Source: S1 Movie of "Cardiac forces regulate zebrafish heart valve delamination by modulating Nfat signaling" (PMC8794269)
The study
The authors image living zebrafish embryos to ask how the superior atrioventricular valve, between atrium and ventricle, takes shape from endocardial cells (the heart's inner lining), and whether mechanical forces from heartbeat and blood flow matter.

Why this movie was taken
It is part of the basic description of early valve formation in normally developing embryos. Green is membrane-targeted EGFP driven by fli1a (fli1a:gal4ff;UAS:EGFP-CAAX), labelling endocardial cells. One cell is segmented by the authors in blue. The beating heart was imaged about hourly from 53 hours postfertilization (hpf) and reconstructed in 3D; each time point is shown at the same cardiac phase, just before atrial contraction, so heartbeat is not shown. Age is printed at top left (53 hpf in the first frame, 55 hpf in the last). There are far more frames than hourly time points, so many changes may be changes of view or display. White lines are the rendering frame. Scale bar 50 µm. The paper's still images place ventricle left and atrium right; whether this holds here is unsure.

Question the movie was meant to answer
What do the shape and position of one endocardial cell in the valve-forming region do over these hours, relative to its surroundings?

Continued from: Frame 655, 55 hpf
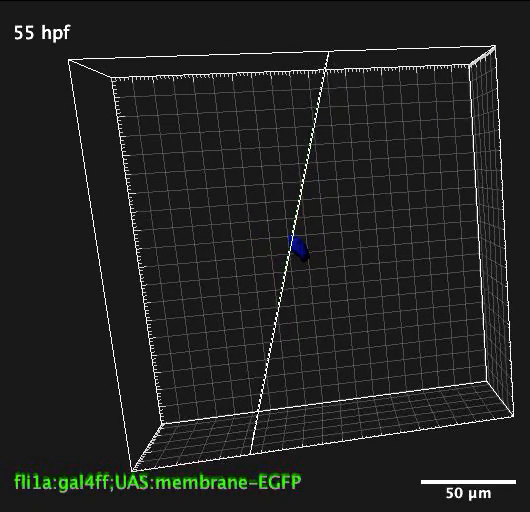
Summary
The endocardium, labelled by membrane EGFP, lines a probable ventricle and a distended, probable atrium joined by a narrow atrioventricular canal. From other work, ventricular-side canal cells extend protrusions into the cardiac jelly from about 48 hpf and reach further in by 56 hpf, before multiple cell layers form by 72 hpf (PMC4894956).

The movie holds only three biological states, and the rest is rotation or hiding of tissue. At 53 hpf the segmented cell is a bent rod about 22 µm long, with a thick ventricular-side end and an arm 4-5 µm wide toward the atrial side. At 54 hpf it is hooked, with a distinct ventricular knob, and its arm has become a plate about 14 by 8 µm. By 55 hpf the knob is almost drawn in, and the cell is a thick block about 16 µm long, mostly on the atrial side of the section. At all three hours it lies at or just outside the bright endocardial ring of the canal. The chambers keep their arrangement and no free leaflet is resolved. The cell therefore probably remodelled at the neck, shifting its bulk toward where its arm first lay; its separation from the lining is not shown.

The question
Partly answered. Position: the cell stays within a few micrometres of the narrowest part of the canal from 53 to 55 hpf. Face-on views from both sides at every hour place it on the outer side of the ring, at a steady distance from the opposite wall. This favours a cardiac jelly-side position already at 53 hpf, not a move there during the movie. Shape: matched edge-on views show it shortening from about 22 to 19-20 to 16 µm, while its outline seen from the atrial side grows from about 80-90 to 140 µm². This is what a cell body following a protrusion into the jelly would look like, but folding or compaction within a poorly labelled lining is not excluded. Section placement and segmentation limit the comparison, the jelly is unlabelled, and one normal embryo cannot test the role of forces.

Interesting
1. The cell's body is thick rather than flat, even at 53 hpf. It may already be changing toward a valve fate, or its nucleus may bulge. Confidence is moderate for the thickness and low for its cause. Labelling nuclei and actin, and measuring volume and surface area in many canal cells, would separate these.

2. The ring is weakly labelled beside the cell and brightest on the opposite wall. The two walls could differ in cell packing or folding as valve formation begins on one side. Mosaic Gal4/UAS expression or signal loss with depth is equally plausible. Confidence is moderate for the asymmetry and low for its meaning. A uniform endothelial reporter, a junction marker and imaging from another side would test it.

3. The change may come in steps: the arm broadens between 53 and 54 hpf, and the ventricular end is drawn in and the bulk shifts between 54 and 55 hpf. An arm that leads and a body that follows would suggest active migration rather than passive bending of the wall. Confidence is low, with one cell and three time points. Imaging every 5-10 minutes with mosaic labelling and a cardiac jelly marker could show the order, and whether lumen contact is lost.

